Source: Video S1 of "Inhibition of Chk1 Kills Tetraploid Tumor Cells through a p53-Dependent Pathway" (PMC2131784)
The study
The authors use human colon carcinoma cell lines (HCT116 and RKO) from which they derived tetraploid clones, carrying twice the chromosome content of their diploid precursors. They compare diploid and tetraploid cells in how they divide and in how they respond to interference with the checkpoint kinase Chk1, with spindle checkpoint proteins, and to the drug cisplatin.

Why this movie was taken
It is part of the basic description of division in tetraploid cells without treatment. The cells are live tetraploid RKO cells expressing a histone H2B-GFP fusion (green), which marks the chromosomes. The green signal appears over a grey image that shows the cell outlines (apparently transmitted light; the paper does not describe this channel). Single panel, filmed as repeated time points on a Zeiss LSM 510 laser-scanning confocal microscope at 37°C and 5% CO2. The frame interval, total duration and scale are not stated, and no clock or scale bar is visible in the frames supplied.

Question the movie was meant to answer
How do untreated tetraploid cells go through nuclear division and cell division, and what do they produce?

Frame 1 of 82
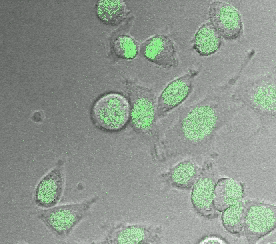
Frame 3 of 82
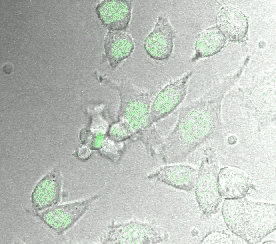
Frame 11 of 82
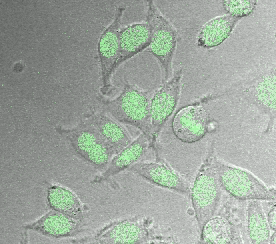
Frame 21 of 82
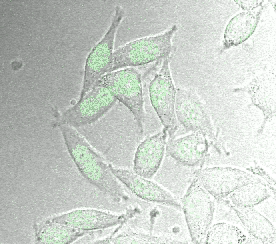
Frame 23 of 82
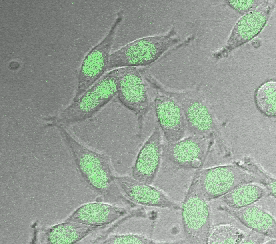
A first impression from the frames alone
Two daughters appear to reunite after they have already spread and decondensed. Seen: in frames 10-12 the two small nuclei are decondensed and lie in elongated, spread bodies with a boundary line between them. By frame 14 the nuclei are close, and by frame 17 they form one bilobed pair in one outline. The other pair had joined by about frame 8, so the two mergers are not simultaneous. Inference: a cytoplasmic bridge may have stayed open and regressed late, after interphase spreading. Fusion of separate cells would look similar. Late reunion differs from a furrow that simply fails at anaphase.

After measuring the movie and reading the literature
Two daughters separate, spread, then apparently become one
In a single filmed four-way division of an untreated tetraploid cancer cell, two of the four daughters had begun to flatten with a visible border between them before that border vanished and they appeared to become one two-nucleus cell, a kind of late failed division already known from other cells.

The cause of this event cannot be tested here: the movie has no membrane, midbody or cytoplasmic marker. What can be tested is whether two daughters were separate and then appeared joined. In one of one four-way divisions followed, they did.

A round tetraploid RKO cell divides its chromosomes four ways. From frame 8-9 four nuclei of similar size lie together, roughly half the area of neighbouring nuclei. Daughters A and B share one outline by frame 8. Daughters U and R do not: U is a closed rounded body at frame 8 and an oval at frame 9, R is a spread spindle shape, and a bright line separates them. Their nuclei stand up to 29 px apart with a 10-12 px gap. Traced along its length the border is above an intracellular null in frames 9-11, weak at frame 12 and at the null in frames 13-14. By frame 15 U and R form a two-lobed pair in one outline, followed by eye to the end. The first reader's staggered timing therefore holds, with completion slightly earlier than stated.

Some measurements weaken this. A simpler straight-bar test is already null at frames 11-12, when the gap is still present, and two other tests failed. A real border with an unrelated neighbour also became unreadable at frames 18-19, so an unseen border is not proof of merger. The trace used hand-placed ends.

Late cytokinesis regression is the best reading, at about 70%. Fusion of separated sisters and close apposition without merger each remain at about one in ten. Two bipolar sister pairs in the same field stayed apart.

None of five other movies opened shows the event with cell outlines. S6, in a Chk1-depleted cell, resembles it in chromatin only: about four masses end as two pairs that part and rejoin. Three daughters of a tripolar division in S7 stay apart.

The source paper already assigns furrow regression and binucleation to Video S1 and reports multipolar mitoses. It describes one binucleate cell from an apparently normal division; the passages read mention neither four daughters nor the delay. Elsewhere, an asbestos-treated cell made four daughters that merged to two, and treated cells regressed 4-16 h into cytokinesis, with fusion often following multipolar division. What is left is one untreated example with staggered mergers, of modest interest.

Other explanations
1) Fusion of two fully separated sisters, about 12%. For: U and R look like complete cells f9-10, and PMC4891019 reports cases where the bridge seemed resolved before fusion. Against: contact since birth, about 11 frames after anaphase. Not excluded.
2) No merger; close apposition or overlap with an unreadable border, about 11%. For: an unrelated-neighbour border drops into the null at f18-19. Against: U/R is null from f13 while that neighbour border still scores 26.8, and the two lobes then share one elongated outline that moves as one to the end, by eye.
3) The f9-12 line was a fold or a neighbour's edge over a never-divided cell, about 5%. Against: U is a closed outline at f8 and f9, and the line runs from the cell-free triangle to the notch between two bodies.
4) U is an unrelated cell, about 2%. Against: sister-sized nucleus, appears where the out-of-focus daughter was.
5) Frame or display artefact: rejected; the change spans consecutive frames and neighbours are unaffected.

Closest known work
Nearest: PMC3071733 (passages opened): a chrysotile-treated lung cancer cell made four daughters that 'merged during telophase and formed only two daughter cells'. Same: four to two. Differs: asbestos-treated, merger at telophase, tubulin label.
PMC4891019 (opened): about 20% of treated mitotic cells regress to one multinucleate cell after 4-16 h in cytokinesis; in some the bridge seemed resolved, then the daughters fused; multipolar divisions were often followed by fusion. Same: late reunion, and reunion after multipolar division. Differs: chrysotile-treated RPE-1 and LC-HK2 cells.
PMC6721694 (passages opened): heat-stressed cells, polyploidy by cytokinesis failure or fusion, then multipolar division; does not show this sequence in the passages read.
PMC3208627 (passages opened): multipolar mitosis of tetraploid cells and p53; no late reunion in the passages read.
Left as new: only one instance in an untreated tetraploid colon line, with the two mergers of one division staggered.

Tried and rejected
Centroid line profile: too noisy. Green-masked oriented ridge: edge artefacts, joined A/B scored as high as U/R. Unmasked straight bar: marginal at f9-10 and null at f11-12. Traced path: separated f9-11 from null, but with hand-placed ends. Tracking to the end: abandoned, it jumped to other nuclei. No time in minutes could be derived.

